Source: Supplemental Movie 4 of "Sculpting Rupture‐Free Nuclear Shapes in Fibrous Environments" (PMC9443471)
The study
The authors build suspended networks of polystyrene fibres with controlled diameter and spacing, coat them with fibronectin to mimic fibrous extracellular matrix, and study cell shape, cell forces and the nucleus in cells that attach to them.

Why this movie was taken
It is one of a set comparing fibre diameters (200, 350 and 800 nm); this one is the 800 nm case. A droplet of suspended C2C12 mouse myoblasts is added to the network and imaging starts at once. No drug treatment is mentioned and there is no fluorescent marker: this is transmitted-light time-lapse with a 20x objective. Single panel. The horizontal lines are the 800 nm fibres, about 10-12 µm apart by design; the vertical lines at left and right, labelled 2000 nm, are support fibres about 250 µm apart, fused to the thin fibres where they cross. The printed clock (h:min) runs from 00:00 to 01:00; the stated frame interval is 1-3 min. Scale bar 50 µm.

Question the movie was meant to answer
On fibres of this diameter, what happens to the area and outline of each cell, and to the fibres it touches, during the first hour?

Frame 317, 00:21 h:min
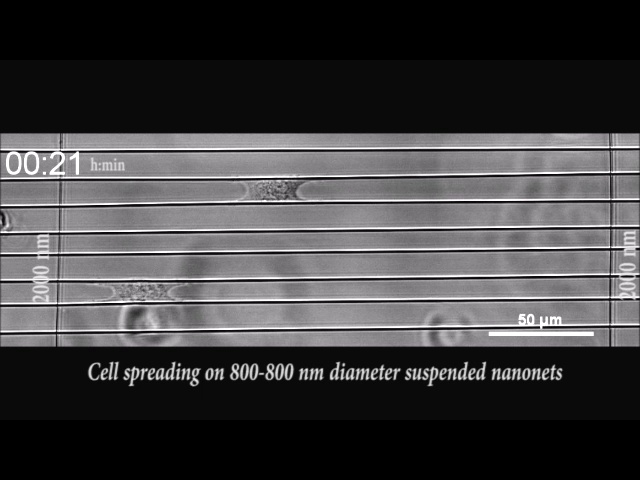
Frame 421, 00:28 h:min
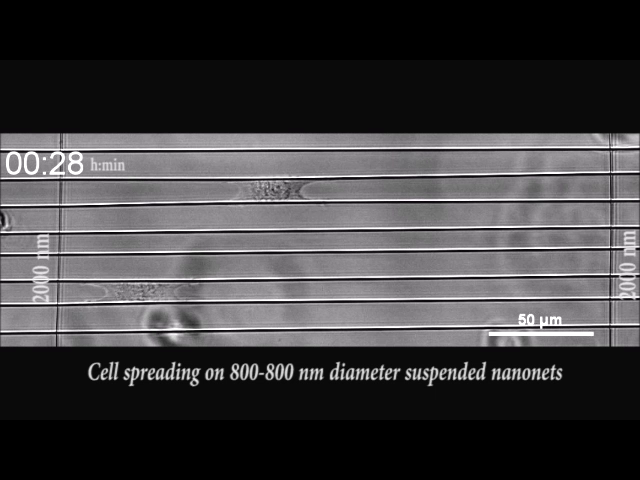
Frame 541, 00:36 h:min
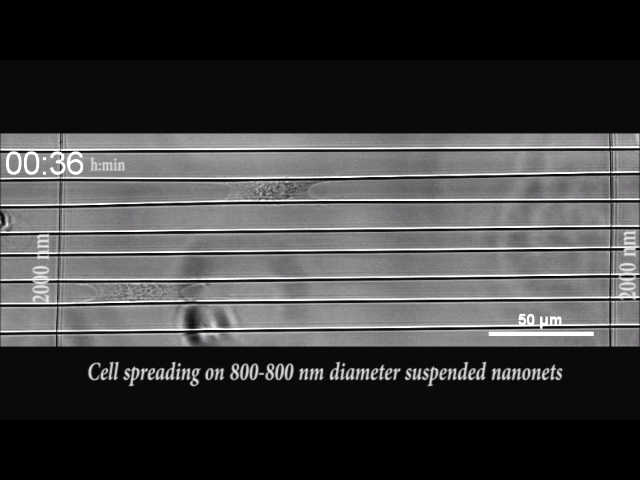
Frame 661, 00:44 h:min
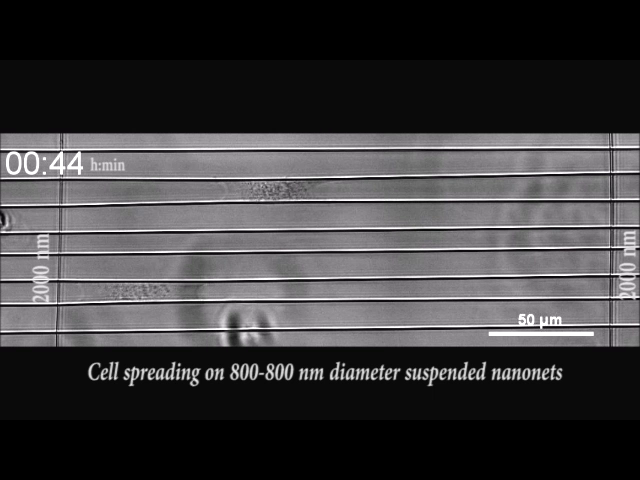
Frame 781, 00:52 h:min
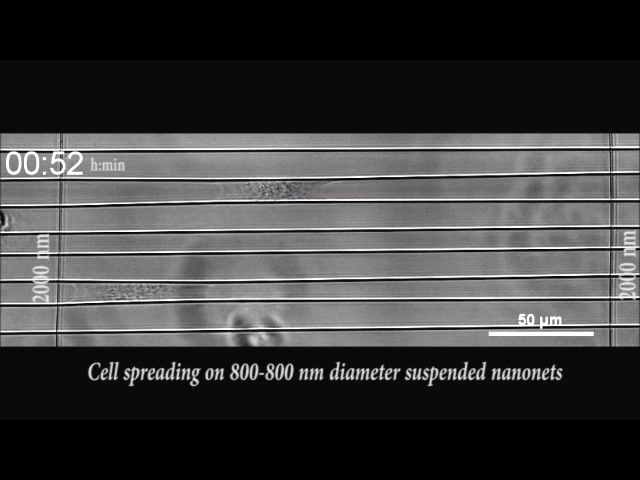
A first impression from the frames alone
Inward pull rises in two steps with a roughly 15 min hold, while spreading continues through the hold. Seen: the lower pair narrows by about 0.65 µm by 00:21 and changes little until about 00:36, although the body widens from about 25 to 40 µm. It then narrows to about 2 µm by 00:52, starting during the fastest widening. Over the hold, the upper pair keeps narrowing. Inference: load is not a simple function of area. The second step could mark adhesion maturation or stress-fibre assembly. It could also be partly mechanical, because the far corners reach nearer mid-span, where a fibre bends more for the same force.

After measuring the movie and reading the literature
One cell's pull pauses, then roughly triples
One muscle-precursor cell spreading between two thin fibres (1 of the 2 cells in this movie) drew them inward, paused for about 15 minutes while it kept lengthening, then drew them in about three times further; why it did so is untested.

A myoblast that settles between two suspended fibres spreads along them and draws them together, so the fibres act as force gauges. The first reader reported that the lower cell pulls in two steps with a pause between. Tracking seven fibres in all 61 distinct images shows that the pause is real in this cell. The pair narrows by 0.57 um by 22 min, drifts to 0.63 um by 36 min, then reaches about 1.9 um by 51 min. The rates are 0.084, 0.005 and 0.091 um/min. Both fibres move, in opposite directions, and an empty neighbouring pair stays within 0.05 um.

The count limits the claim. The upper cell, the only other one on 800 nm fibres here, has no such hold: 1 of 2. Of five usable cells in other movies, one 350 nm cell pauses at 27-45 min before a smaller second rise; three others on 350 nm and one on 200 nm do not. That is one clear and one weak case of seven.

The lower cell kept spreading through its pause: the distance between its hollow edges grew from 27 to 38 um, although by eye its corners hardly moved.

Could the step be only mechanical? With estimated corner positions, constant force predicts 1-10 percent more deflection, or at most 31 percent for a generous shift, against about threefold seen. The sum of outer fibre slopes, independent of load position for a taut fibre, stays at 22-25 mrad and then reaches 60-64. Geometry alone is therefore rejected. Calling this force assumes constant fibre tension, and corners were not tracked.

At about 37 min the left concave edge jumps outward, a double arc is briefly visible, and elongation rises to 1.9 um/min. The tracker was guided by hand, so the size of the jump is less certain than its presence. I infer that the cell filled in behind fixed corners and then rebuilt its edge and pulled harder. Cause is untested: there are no markers, and order is unresolved at 1 min. Against a simple version, the upper cell also had concave edges and pulled steadily harder.

The source paper plots only mean force. Its 800 nm curve has a faint shoulder near 24-36 min within error bars; no single-cell hold is described. I viewed Figures 1 and 2 and read the supplement's legends, not its images. The nearest work, PMC7374753, shows lamella filling before fibre pulling in side protrusions; PMC2581916 separates protrusion from traction on flat surfaces. What is left is one carefully measured cell, worth checking against the authors' individual traces.

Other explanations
(1) Geometry: far corners nearer mid-span. At constant force the estimated shift predicts 1.01x (taut string) or 1.10x (beam), a generous shift 1.08x or 1.31x, against about 3x seen. Corner positions there were estimated by eye, not tracked. As sole cause under 5 percent; small contribution possible.
(2) Tracking, drift, focus or repeated frames: opposite motion of the two fibres, quiet neighbours, different time course of the other cell. Under 3 percent.
(3) Out-of-focus body near the lower fibre: the upper fibre of the pair steps too, and the body drifts through the hold without effect. About 3 percent.
(4) Left end nearing the support fibre changes loading: at onset the edge centre is 16-20 um away and corners about 11-13 um. About 10 percent as contributor.
(5) Adhesion maturation or stress-fibre assembly independent of the edge: compatible, untested, about 25 percent.
(6) Ordinary cell-to-cell irregularity with no distinct state: favoured by the count (2 of 7 at most), about 40 percent; it overlaps with the others.

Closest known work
Nearest opened: PMC7374753 (passages): same laboratory's suspended fibres; in lateral protrusions an interfiber lamellum fills the bay, widens, then pulls the neighbouring fibre, with force rising beyond 10 um width. Same: bay filling goes with later inward pull. Differs: side protrusions of already spread cells; no mid-spreading hold.
PMC2581916 (opened, opening passages): fibroblasts spreading on flat substrates go from continuous protrusion with very low traction to a later high-traction phase. Same: extension and traction are separable. Differs: low force then one rise; here a hold at an intermediate level then a second rise, on fibres.
PMC9443471 (source, opened): same cells and method, averages only.
PMC12436249: abstract opening in search results only, not opened; force build-up and actin branching during spreading.
Left as new: one well-measured single-cell time course with an intermediate hold during lengthening on 800 nm fibres. Work on membrane tension and contraction in spreading is remembered, was not found, and is a lead only.

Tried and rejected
First edge tracker locked on to internal texture; its lengths are discarded. The replacement follows a hand-drawn guide within +-6 px, and that guide is itself steepest at 35-40 min, so the size of the edge jump is partly guided; the unguided kymograph and frames show the change. A check lower-left slope uses x 66-98 px and later includes fibre under the cell, so its absolute value is approximate; the right-hand slope alone rises 3.8 to about 12 mrad. The tensionless-beam fit gives a low hold then a rise but doubles within the hold (0.02 to 0.04) and is unstable near the support; the string fit also climbs to 1.15 at 59 min for that reason. The lower pair bows outward slightly, about 0.1 um, near 8 min, and the upper pair has a transient at 47 min; both unexplained. F0 gave no values. In Movie 3, cell 1 left side and empty pair e2 mistracked. Tests the claim needs but lacks: tracked corners, single-cell force traces from more 800 nm cells, markers, faster sampling.

